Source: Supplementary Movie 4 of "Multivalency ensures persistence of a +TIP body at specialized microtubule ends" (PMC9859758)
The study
The authors purify three budding yeast proteins that bind microtubule plus-ends, Kar9, Bim1 and Bik1 (Bik1 is the relative of human CLIP-170), and test how they interact, alone and in mixtures, in the test tube. They also study the same proteins in living yeast cells.

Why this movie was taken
It is one of a set comparing the physical behaviour of different protein combinations. This one shows Bik1 alone. There are no cells and no microtubules. Recombinant full-length Bik1 made in bacteria is diluted into lower-salt buffer without crowding agent (for this assay the methods give about 10 µM protein and 220 mM NaCl, pH 7.5) in a chambered coverglass. It is filmed in a single plane close to the glass. The image is greyscale phase contrast (transmitted light); no fluorescent marker is shown. The paper calls the Bik1 bodies condensates. Single panel; the printed clock runs from 0.0 to 48.0 s over 241 frames, about 0.2 s apart. No scale bar is visible in the frames seen.

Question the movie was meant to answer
How do bodies made of Bik1 alone behave over time, in their shape and in relation to their neighbours, and how fast?

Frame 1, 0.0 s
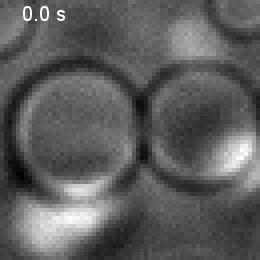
Bik1 is a dimer: a coiled coil joins two chains, each with a CAP-Gly domain that recognises acidic, aromatic-ended protein tails. In yeast, Bik1 works with Bim1 and Kar9 at microtubule plus-ends to help position the spindle. CAP-Gly domains can also bind tails on Bik1 itself, so dimers could crosslink into a network. Lowering the salt probably strengthens such weak contacts, many of them electrostatic, until the protein separates into a dense phase surrounded by dilute solution. With no partners or microtubules here, any cohesion must come from Bik1 alone.

The experiment asks what material that dense phase is. If Bik1 molecules exchange partners quickly, touching bodies should merge and surface tension should round the product; if the bonds are long-lived, they should stick and keep their outlines. The speed of relaxation reflects viscosity relative to surface tension.

Bik1 has already condensed. Two bodies of slightly different size lie side by side, and their smooth, nearly circular outlines suggest that surface tension has shaped them. They are touching or almost so, but each keeps its own curvature. The phase-dark boundary between them is paler midway, which could be an early bridge or merely overlapping phase edges, so fusion is not yet established. Parts of other bodies lie nearby, and the bright patches are probably out-of-focus material.

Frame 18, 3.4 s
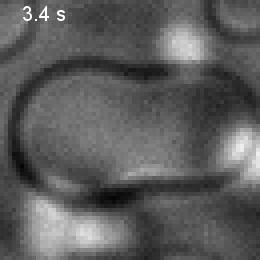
The two Bik1 condensates fuse and behave as a viscous liquid. Within 0.6 s they share an open neck, by 1.2 s no phase-dark boundary separates them, and by 3.4 s the neck has filled to leave one elongated, nearly straight-sided body. The pale midpoint at 0.0 s was therefore probably an early bridge.

Surface tension probably drives this: the sharply concave neck has the lowest pressure, so dense Bik1 phase flows into it from both lobes. The neck widens fastest at first and more slowly as its curvature fades, while the far end of the larger lobe has hardly moved inward. For flow this fast, Bik1–Bik1 contacts must break and re-form within seconds or less, whether made by CAP-Gly domains and tails or by other regions; the movie cannot say which. Bik1 alone is enough for this fluidity. Rounding is incomplete, and the nearby bodies keep their outlines.

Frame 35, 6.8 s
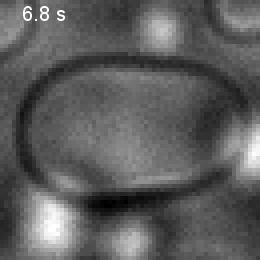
The fused Bik1 condensate keeps relaxing and has become a blunt oval. The last trace of the neck disappears: the flank that was still slightly dented at 3.4 s flattens, then bows outward by about 6.2–6.8 s. Both ends, including the far end of the larger lobe that had barely moved before, now draw inward while the middle widens. Opposite ends moving toward each other rules out simple drift.

With the neck gone, the pressure difference probably now lies between the strongly curved ends and the flatter flanks, pushing dense Bik1 phase from the ends toward the middle. That difference is gentler than the one at the neck, which fits a slower change than the first second of fusion. Bik1 contacts are evidently still rearranging, with no sign yet of an elastic network halting the flow, though the body is not round.

The out-of-focus bright bodies, perhaps small condensates, shift and separate without visibly joining it.

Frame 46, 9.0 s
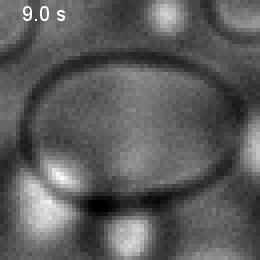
The fused Bik1 condensate is still rounding, but slowly: over these 2.2 s its ends draw in slightly and its flanks bow outward, turning the blunt oval into a fuller ellipse about one and a half times as long as wide. Surface tension is probably still pushing dense Bik1 phase from the curved ends toward the middle. As the body nears a circle, the curvature difference shrinks, so slowing is expected of a simple viscous liquid and need not mean that Bik1 contacts are hardening.

Small bright bodies, probably condensates at another height, overlap the large one without clearly fusing. One withdraws from its far end, where the rim becomes traceable again. Another brightens on both sides of the opposite rim, yet the rim still runs between the two patches, so it probably lies above or below the large body. Overlap in projection is not proof of contact, so this does not show that Bik1 surfaces resist merging.

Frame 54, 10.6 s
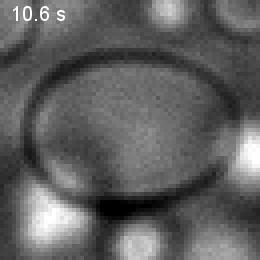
The fused Bik1 condensate keeps flowing toward a circle: both ends draw inward while both flanks move outward, taking it from about one and a half times as long as wide to roughly 1.35. The opposing movements are small and gradual, as expected if surface tension is still driving dense Bik1 phase toward the middle with a weakening push. Bik1 contacts evidently still rearrange more than 10 s after the bodies joined, and nothing here suggests that a permanent network has set.

The bright patch inside the rim loses much of its intensity by 9.6 s, while its partner outside brightens and the rim between them persists. The small body is therefore probably changing height or overlap, rather than being absorbed. At the far end, another bright body intensifies and the rim beside it becomes interrupted, with a paler patch just inside. This could be early contact between Bik1 surfaces or out-of-focus light hiding the boundary; without an open neck, fusion is not established.

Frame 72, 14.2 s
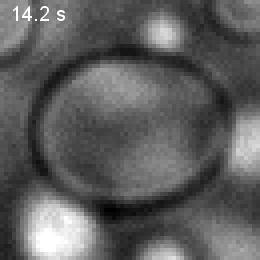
The fused Bik1 condensate keeps rounding, with its length-to-width ratio falling from roughly 1.35 to 1.25. Both ends draw inward gradually and the flanks move out only slightly. Some dense phase may also be moving up or down, which a single focal plane cannot show. The slower approach to a circle still fits surface tension acting on a viscous liquid, with Bik1 contacts rearranging more than 14 s after fusion began.

The body at the far end dims and a faint rim is again discernible beside it, with no neck opening. The broken rim at 10.6 s was therefore probably an optical overlap or a brief contact, not fusion. Another small body drifts up to one flank, but the rim there stays continuous, so contact is unproven. Paler patches strengthen inside the condensate; they are probably bodies at another height or phase effects, and do not establish separate Bik1 phases within it.

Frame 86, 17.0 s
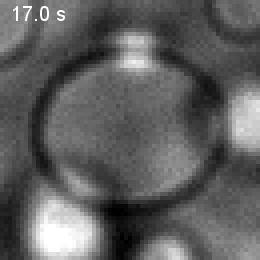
The fused Bik1 condensate keeps rounding steadily: its ends draw in by about 4% and its flanks move out by about 3%, so the length-to-width ratio falls from roughly 1.23 to 1.15. Surface tension has less curvature difference left to work with, so each step is smaller, but the excess over a circle still shrinks at about the same proportional rate as before. That is how a simple viscous liquid relaxes, so nothing here suggests that Bik1 contacts are hardening.

The small body at the flank drifts onto the rim by 15.2 s, then slides along it. Its light splits into an inner and an outer patch, and the brighter one switches repeatedly: inner at 15.2 s, outer at 15.4–16.2 s, nearly equal at 16.4 s, outer again at 16.6 s, and inner at 17.0 s with both strong. Such reversals suggest random motion above or below the large body rather than absorption. If it is Bik1 liquid, its small size should let it merge faster than the first pair, which shared an open neck within 0.6 s. Its survival for about 2 s therefore argues against fusion so far; a height gap or an undrained film of dilute solution could keep it apart.

The pale interior patch nearest this flank fades, supporting an out-of-plane origin.

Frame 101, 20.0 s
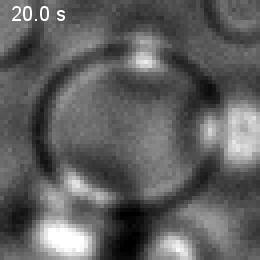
The fused Bik1 condensate finishes most of its rounding: the length-to-width ratio falls from about 1.15 to 1.09, with the ends drawing in and the flanks moving out by only 2–3% each. Neighbours hide parts of the rim, but the visible parts still relax at the earlier proportional rate. Surface tension is thus taking a viscous body smoothly toward a circle, with no sign that an elastic Bik1 network stops it short.

Its small neighbours keep moving without visibly fusing. The body on the flank has now persisted about 5 s since reaching the rim, its brighter half switching outward at 18.0–18.4 s and back inward by 19.0 s. At one end, a bright spot appears just inside the rim by 17.6 s and stays beside the larger bright body, which does not drain into it. Near the opposite end, another neighbour draws back while the streak inside the rim brightens.

Inside patches now pair with outside bodies at three sites, so they are probably light from neighbours at another height, bent by the condensate's curved edge, rather than Bik1 entering it. Separation in height probably explains the lack of fusion, though a draining film remains possible.

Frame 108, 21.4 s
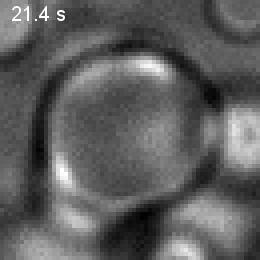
The large Bik1 condensate stays nearly round while its contacts with neighbours change, and one may be starting to fuse. The neighbour beside its lower end shifts toward it and dims, and the bright streak along the facing edge shrinks to a spot. From about 20.8 s, the dark rim that had curved in between the two bodies runs straight on past the neighbour, as if they shared an outer edge. A pale arc still divides them, so this could be a bridge forming or just a closer overlap.

The flank body loses its outer half by about 21.0 s, and the inner half then stretches into a crescent. The rim beside it moves outward by a few percent of the condensate's radius between about 20.2 and 21.4 s, and a dark edge closes over the place where the body sat, while the rim farther along on each side stays put. A local bulge of this kind is what a small droplet being taken in would produce, so this body is probably spreading into the condensate. No open neck is seen, and sliding over or under it remains possible.

At the other end, the inner spot fades while its outside partner stays bright, which favours an optical origin there.

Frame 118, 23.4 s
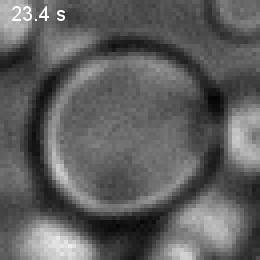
The large Bik1 condensate absorbs the neighbour at its lower end, so the shared outer edge at 21.4 s was probably the start of a bridge. The pale arc between them dissolves by about 22.0 s, leaving a blunt corner. By 22.4 s this has mostly flattened, and by 22.8–23.4 s an unbroken rim encloses a body whose projected area is about a tenth larger than at 20.0 s. It is still slightly elongated, about 1.08 times as long as wide, toward the side where the neighbour entered. Surface tension probably pulls the small lobe in quickly because its curvature is strong and only a short distance of Bik1 phase must flow, unlike the first pair's long rounding. Bik1 contacts are therefore still rearranging more than 20 s into the movie, with no obvious stiffening. The earlier delay probably lay in making contact, perhaps draining a film, so I leaned too far toward a height gap for this neighbour.

The flank crescent fades into the inner edge by 22.8 s, and the rim there stays bulged outward instead of returning. That favours a second, smaller merger at nearly the same time, though no neck was visible and a loss of focus cannot be excluded. The bright body at the other end remains separate.

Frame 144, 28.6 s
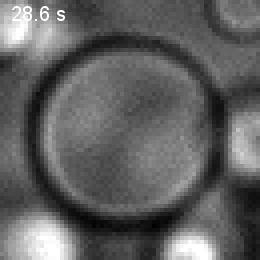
The large Bik1 condensate finishes rounding after its second fusion. Its length-to-width ratio falls from about 1.08 to 1.02 as the flattened sides fill out by about 6%, while the long axis hardly changes. Surface tension removing the last of the elongation explains the shape, but not the size: projected area rises by 5–6%, where rounding at constant volume should not increase it. An in-focus neighbour keeps its radius, so a focus shift is an unlikely cause. The body may be spreading slightly on the glass, or taking in Bik1 from above or below; the single plane cannot say, and no neighbour is seen to enter.

Two close encounters end without fusion. Beside one neighbour, a crescent just inside the rim brightens by 24.2 s and broadens through 26.8 s. It is gone by 27.8 s, as the patch outside shifts away and the rim between them darkens. Its loss together with its outside partner points to light from an overlapping body rather than Bik1 entering, since a merged liquid droplet would not separate again unaided. Beside the larger bright neighbour, the interrupted rim closes by 26.0 s and pales again at about 27.4 s, so that gap was not a growing neck.

Fusion is therefore rapid once a bridge opens, but proximity alone does not ensure one; height differences or an undrained film probably set the wait. Nearby, one body of a pair dims as the other brightens, which could be merging or a focal change.

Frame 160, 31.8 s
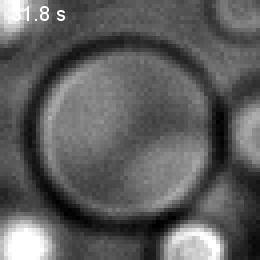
The large Bik1 condensate stays at its nearly circular resting shape with no visible fusion, and its slow increase in projected area is tailing off, adding only about 2%. Surface tension has little shape left to correct, so its stillness says nothing about hardening. Slight spreading on the glass or uptake from another height could still explain the last growth.

Its small neighbours keep moving. The bright spot near its lower flank resolves by 30.2 s into a ring with a greyer centre, as a round body would while changing height. This supports the earlier guess that such spots are small condensates out of focus. The dark rim still separates it from the large body, so closeness has not opened a bridge. Beside the right-hand neighbour, the rim pales around 30.2 s, then is thick and continuous by 31.8 s as that neighbour shifts away: another encounter without fusion.

In the pair near the upper end, the paler body fades by 29.6 s with no visible neck or growth of its partner, favouring loss of focus over merging. The interior patches broaden and one gains a clearer edge, probably from bodies above or below, but their origin remains unproven.

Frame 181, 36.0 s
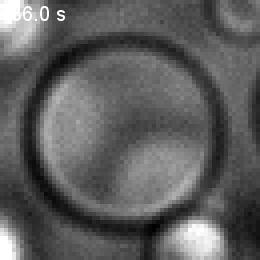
The large Bik1 condensate keeps its nearly circular resting shape, with no measurable growth or fusion, while neighbours drift past or away from it. The right-hand neighbour separates cleanly: their phase-dark rims overlap at 31.8 s, but by 33.2–34.0 s a strip of dilute solution lies between them, and neither rim is visibly drawn out. The two surfaces therefore were not durably stuck. Either they never truly touched, or a film of solution between them never drained enough for a bridge to open. The bright neighbour near the lower left also moves off.

The small body at the lower right stays close, but its ring fills into a bright spot by 33.2 s, reversing the change at 30.2 s. This is further support for a small condensate moving through focus; no neck opens.

The left interior patch shrinks by about 34.0 s, then re-forms lower along the flank. The other patch persists after the right-hand neighbour leaves, so that neighbour is not its source. Unseen bodies above or below remain the likeliest origin.

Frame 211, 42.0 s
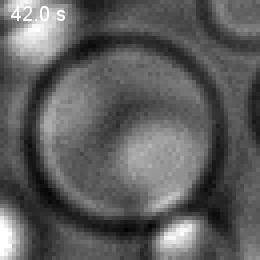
The large Bik1 condensate holds its nearly circular resting shape with no measurable growth, while a neighbour at its lower right comes into closer apparent contact. From about 40 s that bright body slides along the rim and narrows into a flattened patch, and by 41–42 s the pale gap beside it has darkened, so the two phase-dark edges meet in a wedge. The absorbed neighbour also dimmed as their outlines joined at 21.4 s, so this could be the approach to fusion. A dark rim still separates the bodies, however, and narrowing could equally mean a focal change or overlap; no bridge is established.

The bright streak inside the rim shifts with this neighbour, supporting bent light as its source. The broader patch instead rounds up and moves inward from about 39 s, so it probably comes from another body above or below. At the upper left, another bright neighbour drifts toward the rim without visibly joining. Bik1 bodies thus remain mobile, and waiting for a bridge probably still limits merging.

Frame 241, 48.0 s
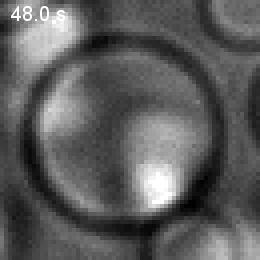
The large Bik1 condensate stays nearly round without measurable growth, and the close contact at 42.0 s does not become fusion. Light from the small body shifts across the rim: the inner streak strengthens from about 44 s, the outer patch fades mainly after 45.6 s, and the streak swells by 47.0 s into a compact spot that moves farther inward by 48.0 s. The rim between the two patches pales at about 44–46 s but is dark again at 48.0 s, and no neck opens. Merged Bik1 liquid should lose its separate outline, so the body probably slid above or below the condensate; the approach to fusion I suggested was more likely overlap. The wedge of dark edges now looks like the junction with a larger, still separate neighbour.

At the upper left, a bright neighbour reaches the rim, which pales by 48.0 s as a streak appears inside. This could be early contact, but overlap is equally possible.

Overall, Bik1 alone forms a viscous liquid: necks vanish within seconds, rounding takes over ten, and waiting for a bridge probably limits merging. Late stillness does not establish hardening.

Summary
Bik1 alone forms a dense liquid phase, probably because many weak contacts between its dimers hold together when the salt is lowered yet keep breaking and re-forming. At 0.0 s two smooth, rounded condensates meet at a boundary that probably already held a small bridge. Surface tension opens the neck within 0.6 s and leaves one elongated body by 3.4 s. Dense Bik1 phase then moves from the curved ends toward the middle. The length-to-width ratio falls from about 1.5 at 9.0 s to 1.35 at 10.6 s, 1.15 at 17.0 s and 1.09 at 20.0 s, as a single smooth decay. A second fusion follows at about 21.4–23.4 s, when a smaller neighbour loses its boundary and the rim closes around both; a tiny body on the flank probably merged at nearly the same time. The product rounds again by about 28 s. From then until 48.0 s it stays nearly round while neighbours approach, overlap it and leave without visible fusion. That stillness is where a liquid should rest, so it says nothing about hardening.

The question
Bik1 condensates behave as viscous liquid droplets: they fuse, pool their contents and relax toward a circle. The neck opens within 0.6 s and fills by 3.4 s; rounding takes more than ten seconds; the smaller neighbour is taken in within about two. The movie answers the question clearly for shape and fusion, best at 0.0–3.4, 10.6, 20.0 and 21.4–23.4 s. It answers only partly for neighbours, because one focal plane cannot separate contact from overlap, so the chance of fusion per encounter is unknown. Without a scale bar it gives times, not viscosity. The companion movies suggest slower shape change when Kar9 is present: a joined Kar9–Bim1–Bik1 pair takes about 100 s to round, and a Kar9–Bik1 pair is still oval at 183 s. Droplet sizes and conditions may differ, so this is only a qualitative comparison.

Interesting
First, the condensate's projected area is about a fifth larger at 31.8 s than at 20.0 s, roughly a third in volume if it stays spherical. About half of the growth accompanies the second fusion; the other half creeps in from 23.4 to 31.8 s with no visible fusion, then stops. It may have absorbed bodies above it or spread on the glass. I am fairly sure of the growth, unsure of the cause. Fast z-stacks of labelled Bik1 on passivated and bare glass would separate these.

Second, a neighbour separated cleanly at 33.2–34.0 s although open necks fill within seconds. Film drainage or surface charge may delay bridging, but a height difference could explain it equally well. Optical tweezers could press droplets together at several salt concentrations and time the wait.

Third, the shape excess over a circle shrank as one exponential with a time constant near 7 s from 7 to 20 s. This fits viscosity alone, but drag at the glass could contribute; I am fairly sure of the time, not its origin. Later work describes Bik1 droplets as a fluid, fractal network of high viscosity and low density, and found that removing the CAP-Gly region or the last four residues abolishes droplets altogether (PMC11782662). Truncation therefore cannot test the speed; point mutants that only weaken the CAP-Gly–tail contact, with relaxation time plotted against droplet size and bead microrheology, could.

